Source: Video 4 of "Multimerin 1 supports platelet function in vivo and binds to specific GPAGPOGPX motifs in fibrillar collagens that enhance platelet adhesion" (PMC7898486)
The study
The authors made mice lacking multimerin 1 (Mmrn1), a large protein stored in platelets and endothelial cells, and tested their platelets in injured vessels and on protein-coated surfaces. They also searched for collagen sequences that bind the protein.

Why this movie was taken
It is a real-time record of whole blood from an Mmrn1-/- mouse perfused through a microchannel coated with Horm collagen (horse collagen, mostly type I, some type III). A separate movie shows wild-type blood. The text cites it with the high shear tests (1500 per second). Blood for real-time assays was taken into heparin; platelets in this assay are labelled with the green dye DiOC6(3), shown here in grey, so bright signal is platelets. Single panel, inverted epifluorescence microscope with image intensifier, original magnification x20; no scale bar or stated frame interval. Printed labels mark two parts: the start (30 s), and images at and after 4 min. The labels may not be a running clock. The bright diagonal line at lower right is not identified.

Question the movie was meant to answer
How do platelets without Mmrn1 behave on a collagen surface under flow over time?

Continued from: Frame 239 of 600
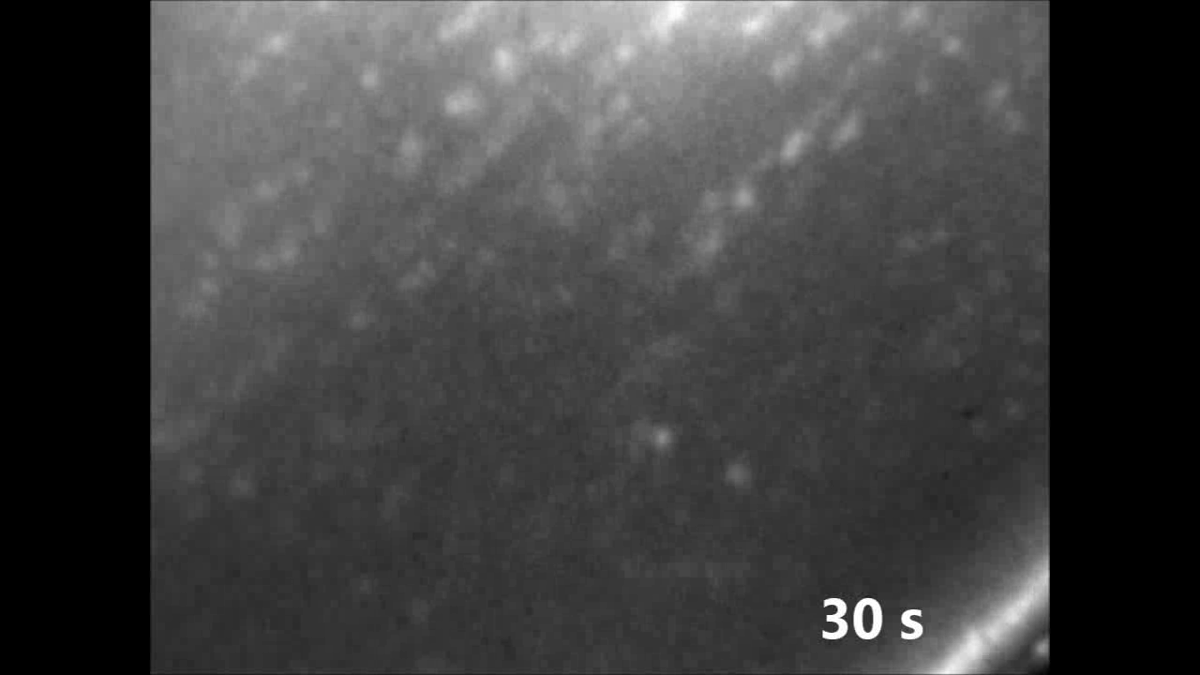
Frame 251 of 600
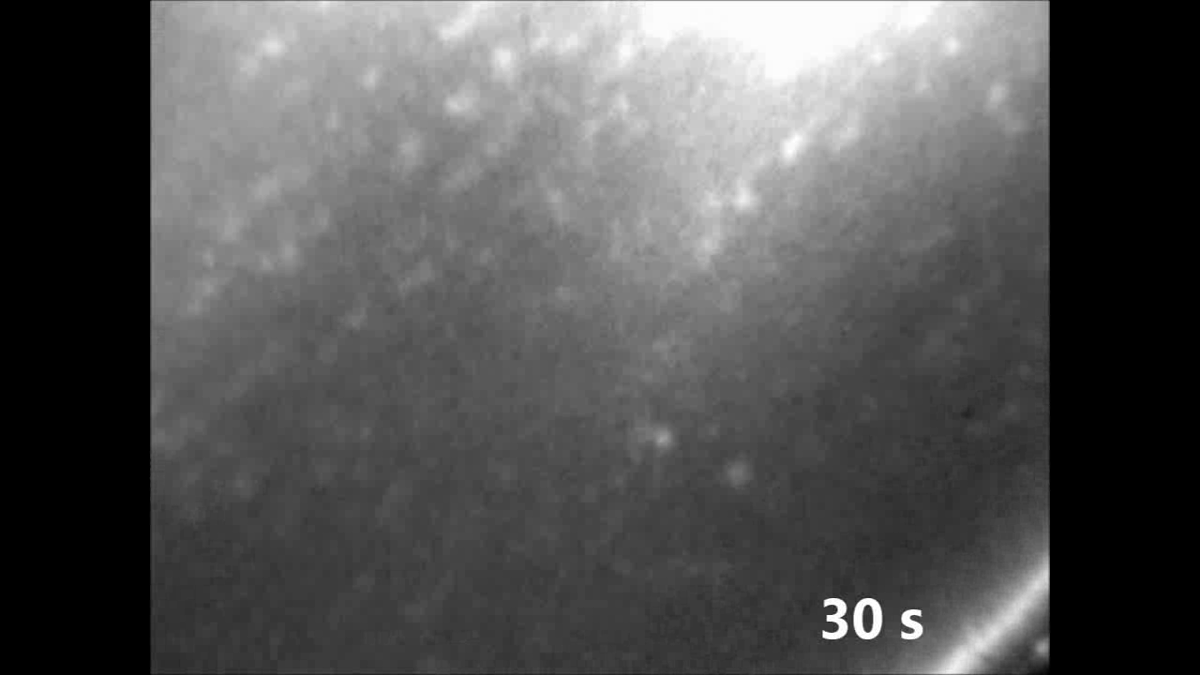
The attached Mmrn1-deficient platelets hold their positions, and I see no convincing new capture or growth. The isolated platelet, the one that crept and then arrested, and the bright pair along the conspicuous row all stay put, as do the bright clusters in the dense area that remain visible. Lasting attachment without Mmrn1, probably through GPVI and integrins, therefore continues. Only the recent bright newcomer on the sparser side of the dense area is still creeping, by a fraction of its width, so its bonds have not yet locked. The row platelets look brighter in the current frame only because the surrounding signal rises with them, so this is not recruitment.

A glow over the densest group flares, subsides, then returns strongly enough to hide the platelets there. When it subsides, the same platelets reappear without obvious gain, so that first flare left no deposit; whether the current one does cannot be judged yet. As before, the glow adds the same light to platelets and bare collagen and leaves the bright line unchanged, which points to out-of-focus bodies passing rather than to fluctuating excitation. Its return to one region may mean that stained cells repeatedly take a similar path there.

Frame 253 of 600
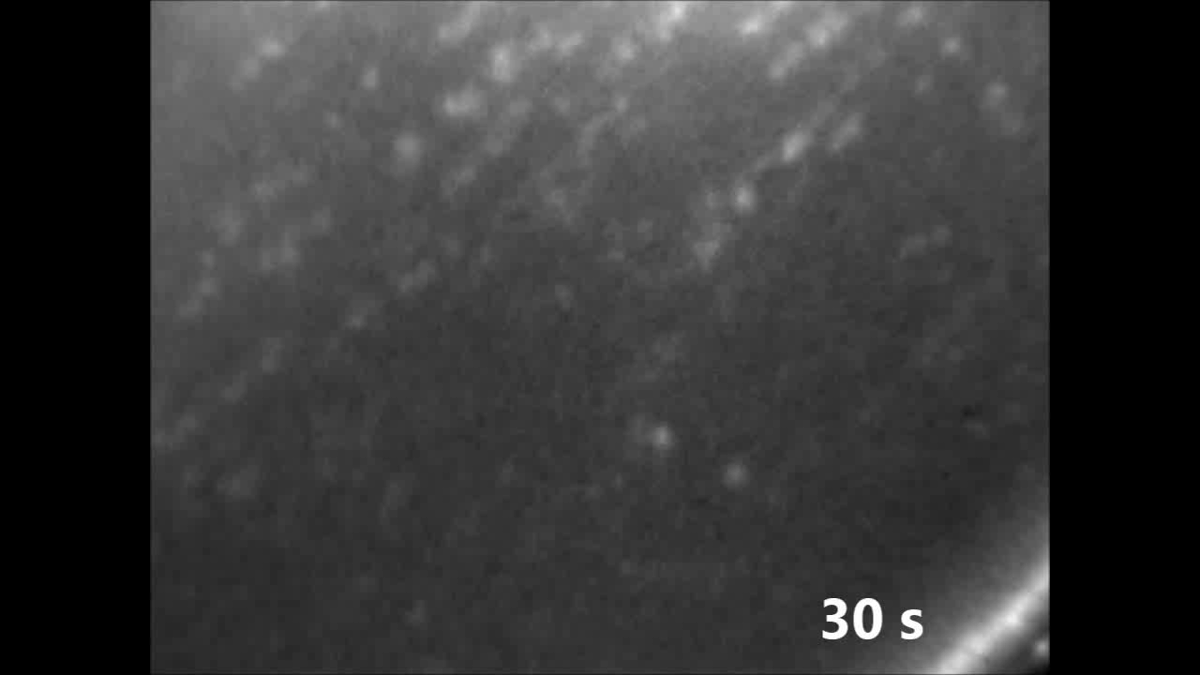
The Mmrn1-deficient platelets come through this glow with their attachments intact and probably with small gains at two sites. The glow over the densest group disappears between one image and the next, and oblique rows of DiOC6(3)-marked platelets reappear beneath it. One diffuse, drawn-out spot at the edge of the dense area is now compact and brighter, and near the far end of the group a short streak has lengthened at its upstream end. Neither can be left-over haze, because the surroundings are darker than before the flare. Platelets may have been caught there while the view was flooded, or those already present may have contracted or spread; a longer look is needed to show that the change lasts.

The linked row platelets look dimmer only because the added light is gone. The isolated platelet and its arrested neighbour keep their places, consistent with lasting GPVI and integrin bonds, though the interval is very short. The faint pair on bare collagen between the conspicuous row and the bright line also remains attached. So abrupt a loss of the glow fits a stained body carried quickly past above the surface.

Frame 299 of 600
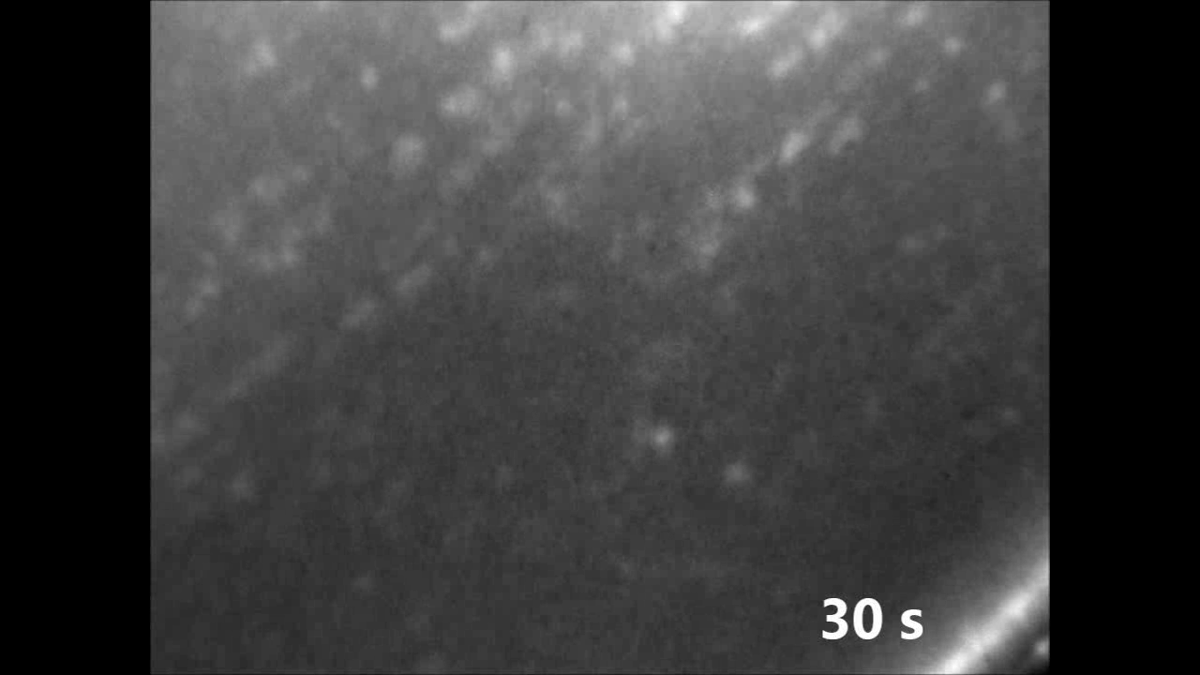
The creeping Mmrn1-deficient newcomer on the sparser side of the dense area slows and stops. It edges downstream to reach a dimmer platelet, lengthens beside it and then holds through the last images, so a further platelet without Mmrn1 has passed from mobile tethering to arrest. It probably did so by the usual handover from GPIb to GPVI and integrins, helped perhaps by the platelet it met.

The gains that appeared as the last glow cleared are still there, which favours captured or reshaped platelets over a passing effect. The two platelets on otherwise bare collagen, including the one that crept and arrested, hold position throughout, as do the linked row platelets. The dim patch beside the row changes outline without gaining lasting DiOC6(3) signal. The dense group as a whole looks brighter mainly because the surrounding glow rises and falls. The faint pair nearer the bright line persists, one of its members weakening at the end.

The label still reads 30 s. If this is real-time video at an ordinary frame rate, only seconds have probably passed, so build-up limited to a few single-platelet gains is not evidence of a defect caused by missing Mmrn1.

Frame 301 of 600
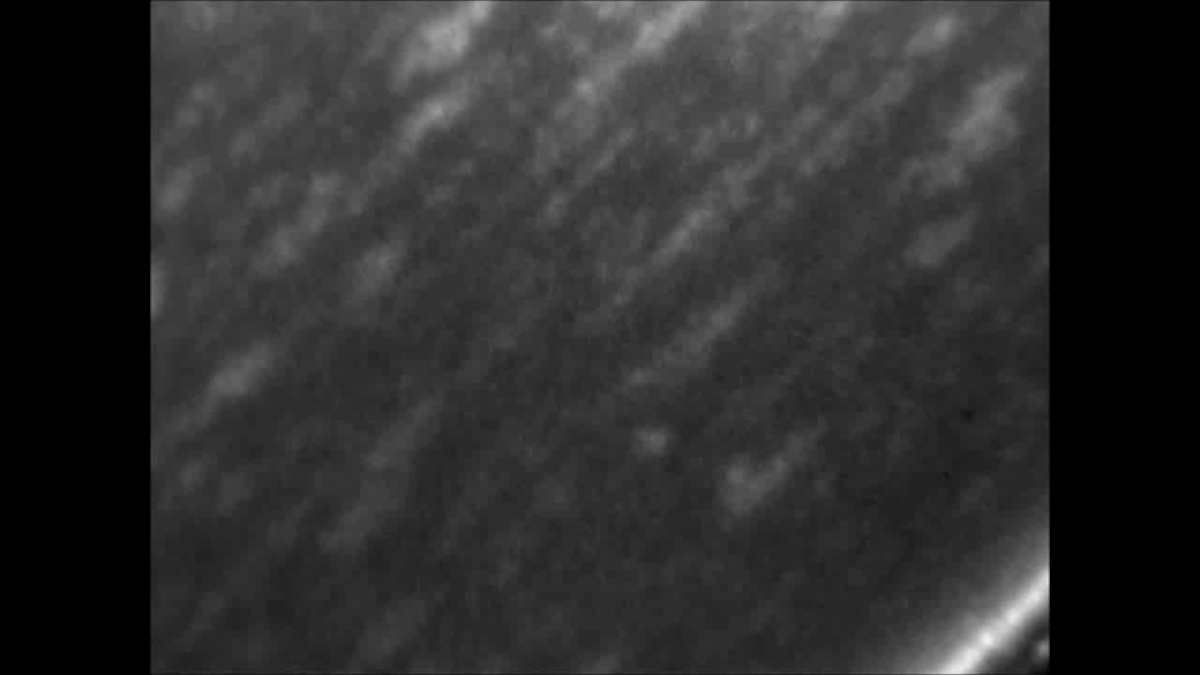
The Mmrn1-deficient platelets have gone from sparse adhesion to elongated aggregates, but the growth itself was not recorded. The change falls at a cut in the film: the 30 s label disappears, and the same bright line shows that the field is about the same, so this is presumably the start of the part at and after 4 min.

DiOC6(3)-marked clusters now lie as oblique streaks parallel to the former rows, with bare collagen between them. One site on formerly bare collagen still holds a compact spot, while its neighbour's site carries a drawn-out cluster, as if an attached platelet seeded recruitment. Sustained build-up would normally need ADP, thromboxane and αIIbβ3 bridging, so these steps probably still work without Mmrn1. Flow and collagen fibres could both shape the streaks.

The bright row pair is no longer distinct; those platelets may have been overgrown, lost or blurred by focus. Whether these clusters are stable, or smaller than wild-type, cannot be judged yet.

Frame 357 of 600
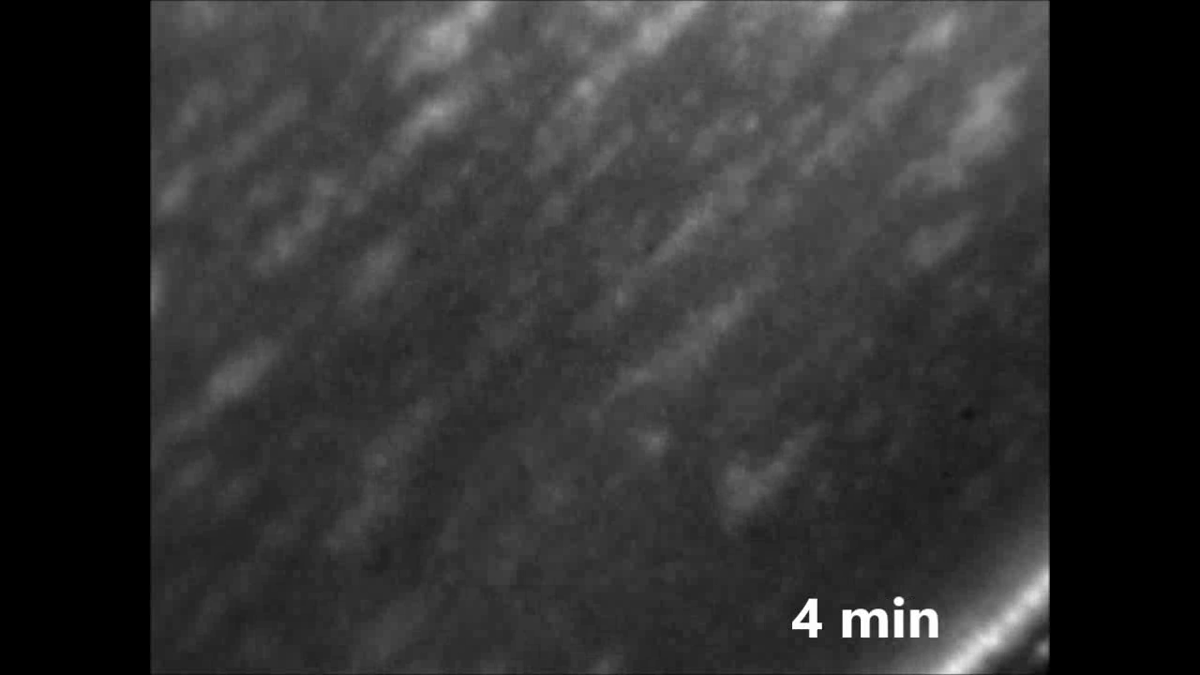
The Mmrn1-deficient aggregates are holding together under flow, with no convincing growth or shedding. The printed 4 min label confirms that the cut led into the late part of the recording. The elongated DiOC6(3)-marked clusters, including the forked one nearest the bright line, keep their places and outlines, and the compact spot beside it on otherwise bare collagen also remains. If flow were peeling platelets away, the narrow ends of these clusters should shorten or break off, and they do not. Such cohesion probably rests on activated αIIbβ3 bridging platelets through fibrinogen and von Willebrand factor, with GPVI and α2β1 anchoring the base; heparin makes a large fibrin contribution less likely.

The slight brightening between clusters in the current frame is diffuse, so it is not recruitment. This stretch is probably only seconds long, so the lack of growth does not show that build-up has plateaued, nor that missing Mmrn1 limits it.

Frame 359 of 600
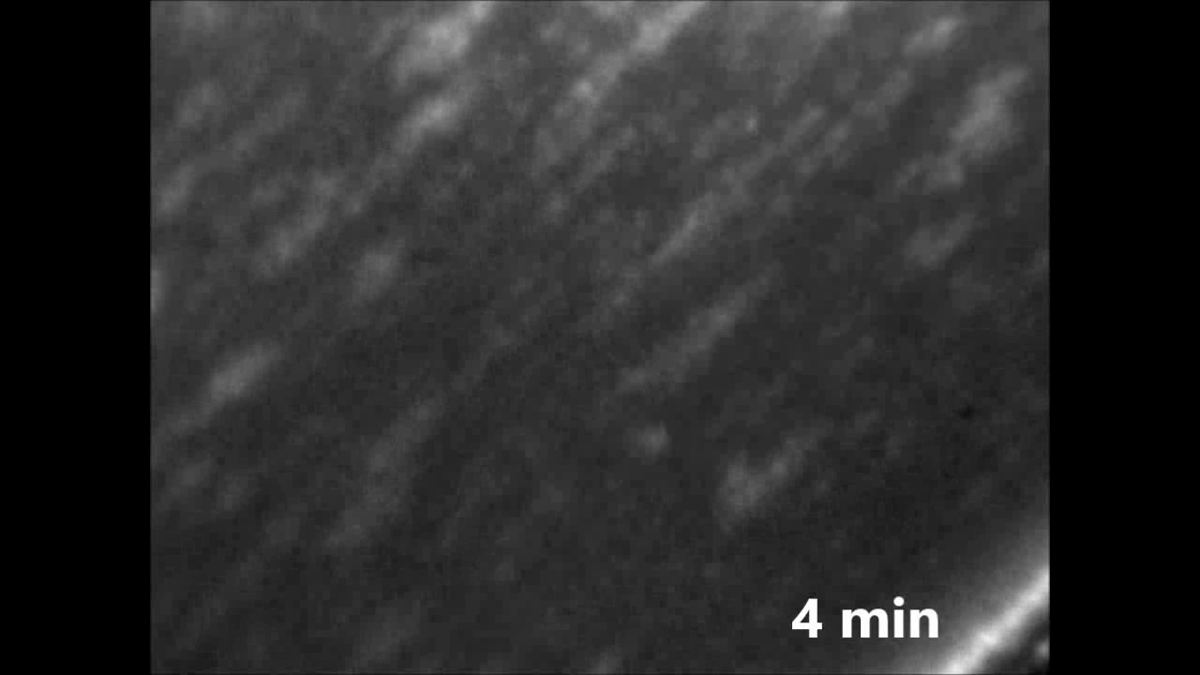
The Mmrn1-deficient aggregates neither grow nor shed platelets over this very short interval. The diffuse glow between them drops away in one step, and the forked cluster nearest the bright line, the compact spot beside it and the larger streaks all keep their places. The clusters look dimmer only because the added light has gone, which supports the earlier reading that the glow was not recruitment. Lost platelets would instead leave a gap or a shortened end in a particular cluster.

With the glow gone, thin parallel DiOC6(3) streaks stand out between the larger clusters in the more crowded area. They are probably platelets strung along flow-aligned collagen or trailing from aggregates, now seen with better contrast. Stained cells smeared by motion as they pass are also possible, since these streaks are distinct only in the current frame.

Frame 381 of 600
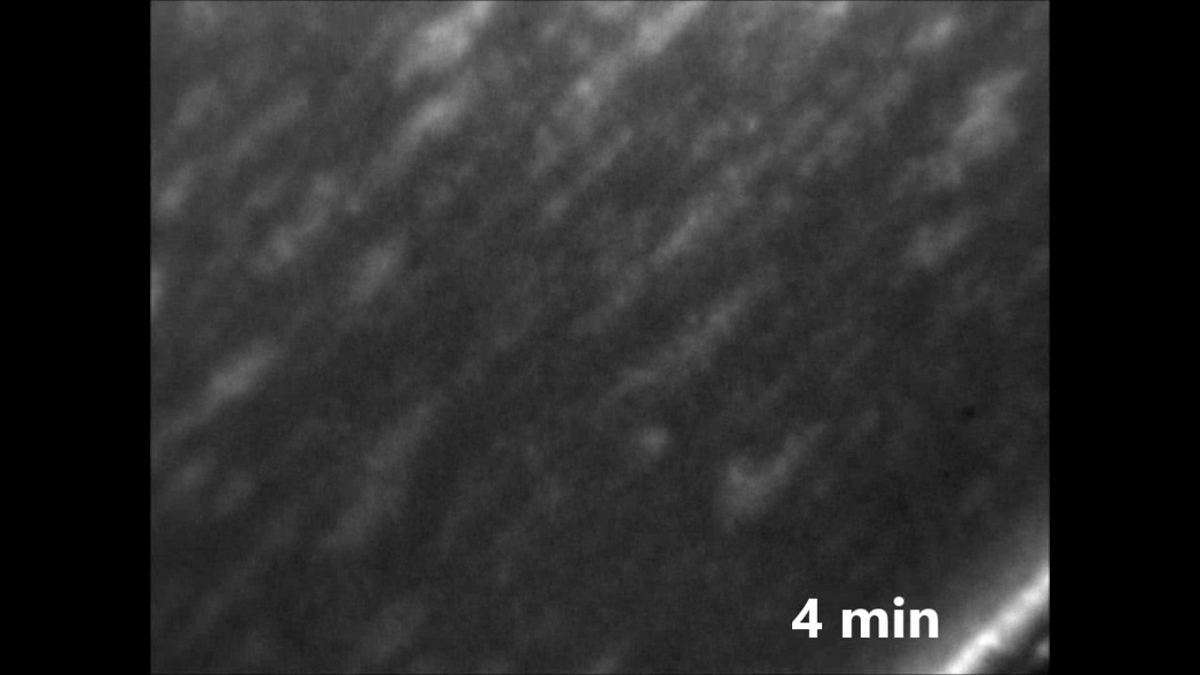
The Mmrn1-deficient aggregates stay anchored and intact, with no convincing capture, growth or shedding. The forked cluster nearest the bright line, the compact spot beside it and the two long streaks on the more open collagen keep their positions and tapered ends throughout. Their outlines soften and sharpen slightly, but no change lasts or moves in one direction, so it does not indicate platelets joining or leaving.

The thin parallel DiOC6(3) streaks in the crowded area, which I could not separate from passing cells last time, remain in place through the whole interval. Cells smeared by motion would not keep reappearing at the same sites, so most of these streaks are probably attached platelets, lined up along collagen fibres or trailing from aggregates with the flow. Without Mmrn1, then, even the thin deposits resist drag for this short stretch, presumably through collagen receptors and αIIbβ3, though how strongly compared with wild-type remains unknown.

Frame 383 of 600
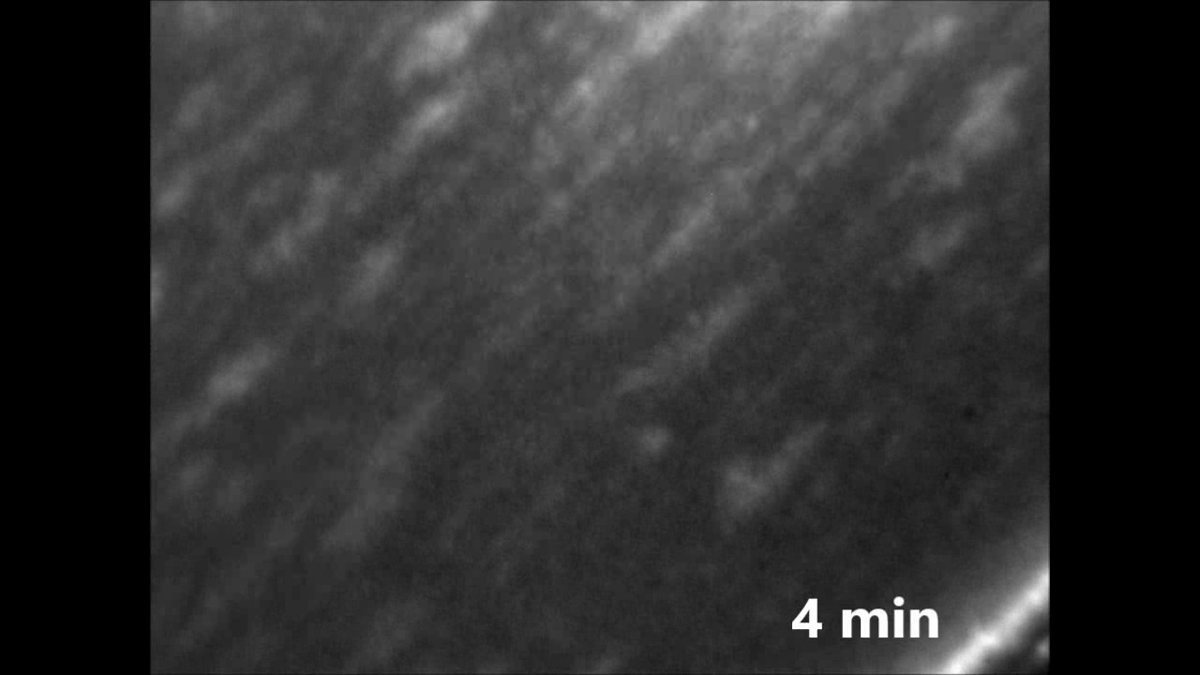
The Mmrn1-deficient aggregates do not visibly gain or lose platelets over this two-frame interval. A diffuse glow rises over the crowded area and fades toward the bright line. The long streaks beneath it, the compact spot on open collagen and the forked cluster all keep their positions and tapered ends. Newly caught platelets would brighten or extend particular clusters, whereas this glow adds similar light to the clusters and to the bare collagen between them. It also makes the thin DiOC6(3) streaks harder to see, so their fainter look is not detachment.

The glow resembles the flares of the 30 s part, in which light was likewise added without making the platelets stand out more. That again suits a stained leukocyte or loose platelet clump passing out of focus better than fluctuating excitation, though two frames cannot show it travelling. Whether this one leaves anything behind can be judged only once it clears.

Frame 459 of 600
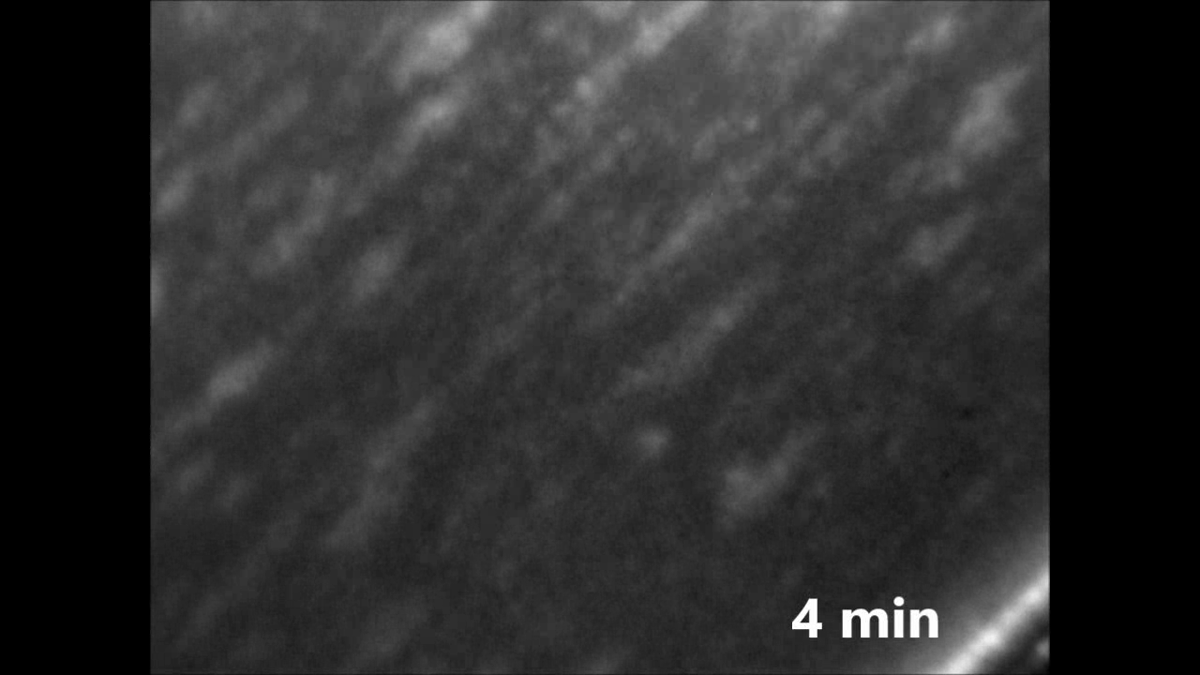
The Mmrn1-deficient aggregates are holding firm, and the glow left open last time cleared without an obvious deposit. Beneath it, the two long clusters, the small bright spots beside them and the thin parallel DiOC6(3) streaks reappear at the same sites, with outlines that vary only as the glow changes. The forked cluster and the compact spot on open collagen also stay put, with no lasting extension, gap or downstream slip.

The glow later returns over the same crowded area and partly subsides. Repeated brightening in one region does not need a fluctuating lamp: separate stained bodies passing above the surface would each add a brief haze, and cells at this shear could cross the field too fast to be followed from image to image. None of these passes leaves a visible addition.

Even thin deposits resist drag without Mmrn1, probably through collagen receptors at the base and αIIbβ3 between platelets. Slow growth or exchange of individual platelets within clusters could still go unseen at this resolution.

